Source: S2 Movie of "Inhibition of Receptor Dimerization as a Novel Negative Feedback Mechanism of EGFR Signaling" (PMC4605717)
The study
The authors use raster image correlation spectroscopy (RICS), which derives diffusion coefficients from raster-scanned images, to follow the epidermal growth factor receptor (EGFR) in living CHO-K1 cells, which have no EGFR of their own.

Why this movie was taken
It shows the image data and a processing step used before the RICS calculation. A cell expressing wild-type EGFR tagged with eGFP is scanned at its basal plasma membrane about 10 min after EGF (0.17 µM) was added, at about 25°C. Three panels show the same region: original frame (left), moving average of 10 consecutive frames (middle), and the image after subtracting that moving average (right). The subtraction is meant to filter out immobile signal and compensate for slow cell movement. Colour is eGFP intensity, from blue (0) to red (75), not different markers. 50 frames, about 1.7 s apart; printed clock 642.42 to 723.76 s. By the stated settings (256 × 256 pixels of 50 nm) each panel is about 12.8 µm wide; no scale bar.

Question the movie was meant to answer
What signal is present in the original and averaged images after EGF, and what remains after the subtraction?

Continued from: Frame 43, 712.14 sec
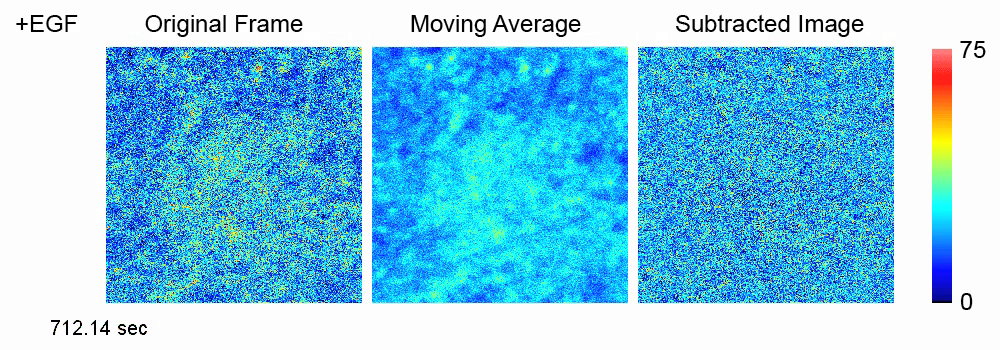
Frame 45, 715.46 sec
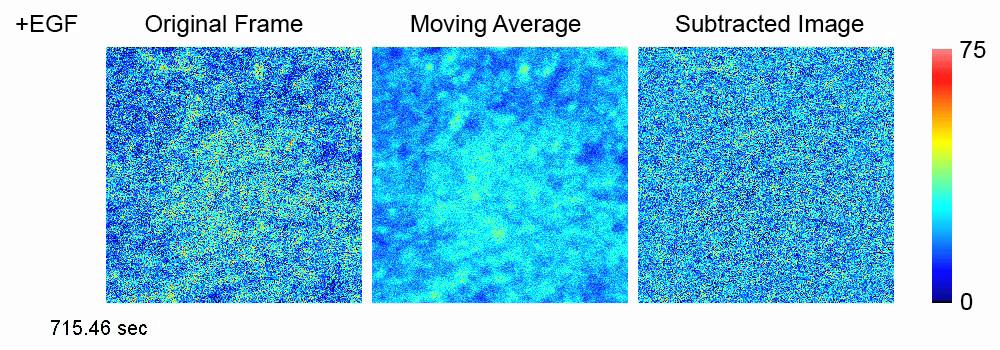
EGFR keeps its broad arrangement over these 3.3 s, but two neighbouring puncta in the row now behave differently. The brightest is still receptor-rich in all three scans and stays within about 0.1 µm, becoming more elongated in the last, and the average holds it firmly. Its neighbour weakens from scan to scan until it is barely distinguishable, and the average there also begins to dim, although it still shares about eight of ten frames with the last. That neighbour may be a cluster, coated pit or docked endosome losing receptors or moving out of focus. Photon noise could still account for part of a decline this short, and uptake cannot be inferred.

Because the brightest punctum holds its place while the other fades, a local change is likelier than a shift of the whole membrane. Brighter patches in the denser centre break up in single scans while their averaged sites remain, so no lasting loss is evident. The receptor-poor gaps persist, and subtraction still leaves near-uniform grain.

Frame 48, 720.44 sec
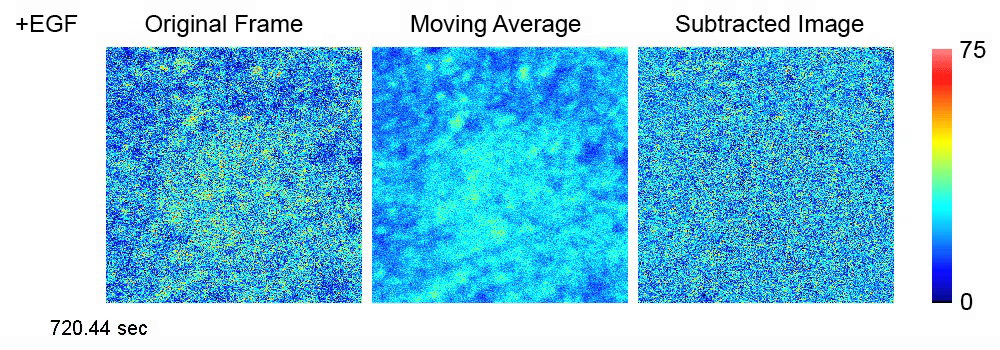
EGFR has become more concentrated at one site, on the receptor-rich strip beside the gap above the denser centre. The strip starts out elongated and diffuse. In the last two scans its signal is a compact spot partway along it, in the same place to within about 0.15 µm, and the average brightens there too. Receptors may be gathering in a cluster or coated pit, or an endosome may have come into focus; local membrane height could also contribute. Two scans cannot show whether this lasts, and the earlier brief spot on this strip urges caution.

The brightest punctum in the row remains visible in the scans, though slightly weaker in the average. The central patch flares and then breaks up in single scans, while its averaged site dims but persists.

The broad layer and gaps hold, in averages sharing about seven of ten frames. Subtraction leaves at most a faint trace of the new spot on near-uniform grain, because the average partly absorbs it.

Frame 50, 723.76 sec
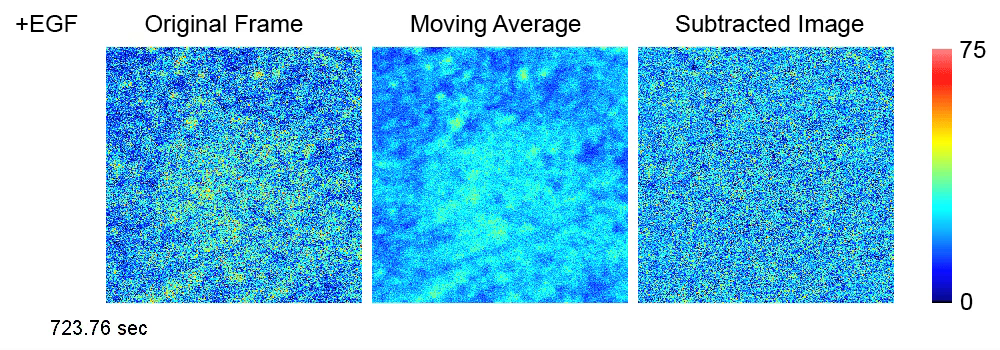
EGFR stays concentrated at the spot on the strip beside the gap. The spot is now present in four consecutive scans, briefly looks split at 722.10 s, and has crept about 0.3 µm toward the centre since 718.78 s; it remains bright in the average. That makes a brief noise flare less likely and favours a cluster, coated pit or endosome with some freedom to move, though 5 s cannot show which, or whether it will be internalised.

The brightest punctum in the row advances another 0.2 µm inward. Since 702.18 s it has travelled about 0.9 µm, at roughly 40 nm/s on average, so it is being carried rather than jiggling about a fixed site. Its neighbour was visible again at 720.44 and 722.10 s, so my suggestion at 715.46 s that it was losing receptors now looks less likely than flicker or focus change.

The broad layer and gaps persist, including the gap above the centre, and the oblique streak remains faintly. Subtraction leaves near-uniform grain with at most faint traces of these sites: mobile-receptor fluctuations mixed with photon noise, the input for RICS. Nothing in this recording alone ties the pattern to EGF.

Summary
EGFR diffuses in the plasma membrane. In other cells, EGF drives it into active dimers and clusters, often captured by coated pits and internalised, which slows or immobilises it; eGFP-EGFR in CHO cells slowed from 0.11 to 0.07 µm²/s after EGF, then recovered within about 20 min (PMC6650801). Here the eGFP tag reports all introduced receptor, with or without EGF.

From 642.42 to 723.76 s, the basal membrane kept a dense central EGFR layer, a receptor-poor patch to one side and a gap above the centre, probably reflecting membrane contour and retention. The whole field did not drift measurably. Smaller sites changed over seconds. One bright punctum gave way to a row by 662.34 s, and one site in the row emptied, refilled and emptied again (680.60 to 693.88 s). An oblique streak near the opposite border was prominent around 690 s, then faded. A spot moved about 0.4 µm in from the side margin and apparently back (665.66 to 672.30 s). Another punctum entered at the border at 668.98 s, paused about 0.4 µm inside it, then travelled about 0.9 µm inward from 702.18 s.

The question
After EGF, single scans show a noisy but uneven EGFR layer. The ten-frame average reveals its lasting structure: the dense centre, receptor-poor areas, puncta and streak. Subtraction leaves near-uniform grain throughout, stronger where EGFR is denser, with brief traces where structures moved or changed brightness (642.42, 665.66–670.64, 680.60–688.90 and 708.82 s). Its non-zero level matches the mean of the original, so a mean was probably added back, as in other RICS work (PMC6053083).

The movie clearly shows that slow and immobile pattern is removed. It only partly shows what remains: mobile receptors and photon noise look alike by eye and need correlation analysis. It gives no diffusion coefficient. The companion recording before EGF also has a brighter centre, lasting bright puncta and near-uniform grain after subtraction, so none of these is in itself an EGF response. The averages here hold roughly two to three times as many small bright foci through most of the recording, which could reflect EGF-driven clustering, but with one recording each, focus or region could explain it.

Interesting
1. Some receptor-rich sites outlast the averaging window by tens of seconds yet flicker and shift by 0.1–0.3 µm. They may be tethered clusters, docked endosomes, or coated pits, which last about a minute in other cells, with plaques lasting longer (PMC2731173). Persistence is fairly certain, identity is not. Two-colour TIRF with clathrin or Rab5, plus FRAP of single sites, would test identity and receptor exchange.

2. One EGFR-rich punctum pauses near the border, then moves inward at about 40 nm/s while its surroundings stay put. It could be an endosome, or a cluster dragged by the cytoskeleton. I am fairly sure of the movement and unsure of its cause. Faster imaging with labelled EGF, Rab5 and actin, with and without nocodazole or an actin inhibitor, would separate these. Such movers leave traces after subtraction and could add a slow component to RICS.

3. The gap above the centre keeps its dark core to the end, but its lower part partly fills while EGFR gathers into a spot on the adjoining strip. Membrane may be settling onto the glass, or receptors may be entering an area that excluded them. Confidence in the partial filling is moderate. A uniform membrane dye or interference reflection imaging alongside EGFR would separate these causes.

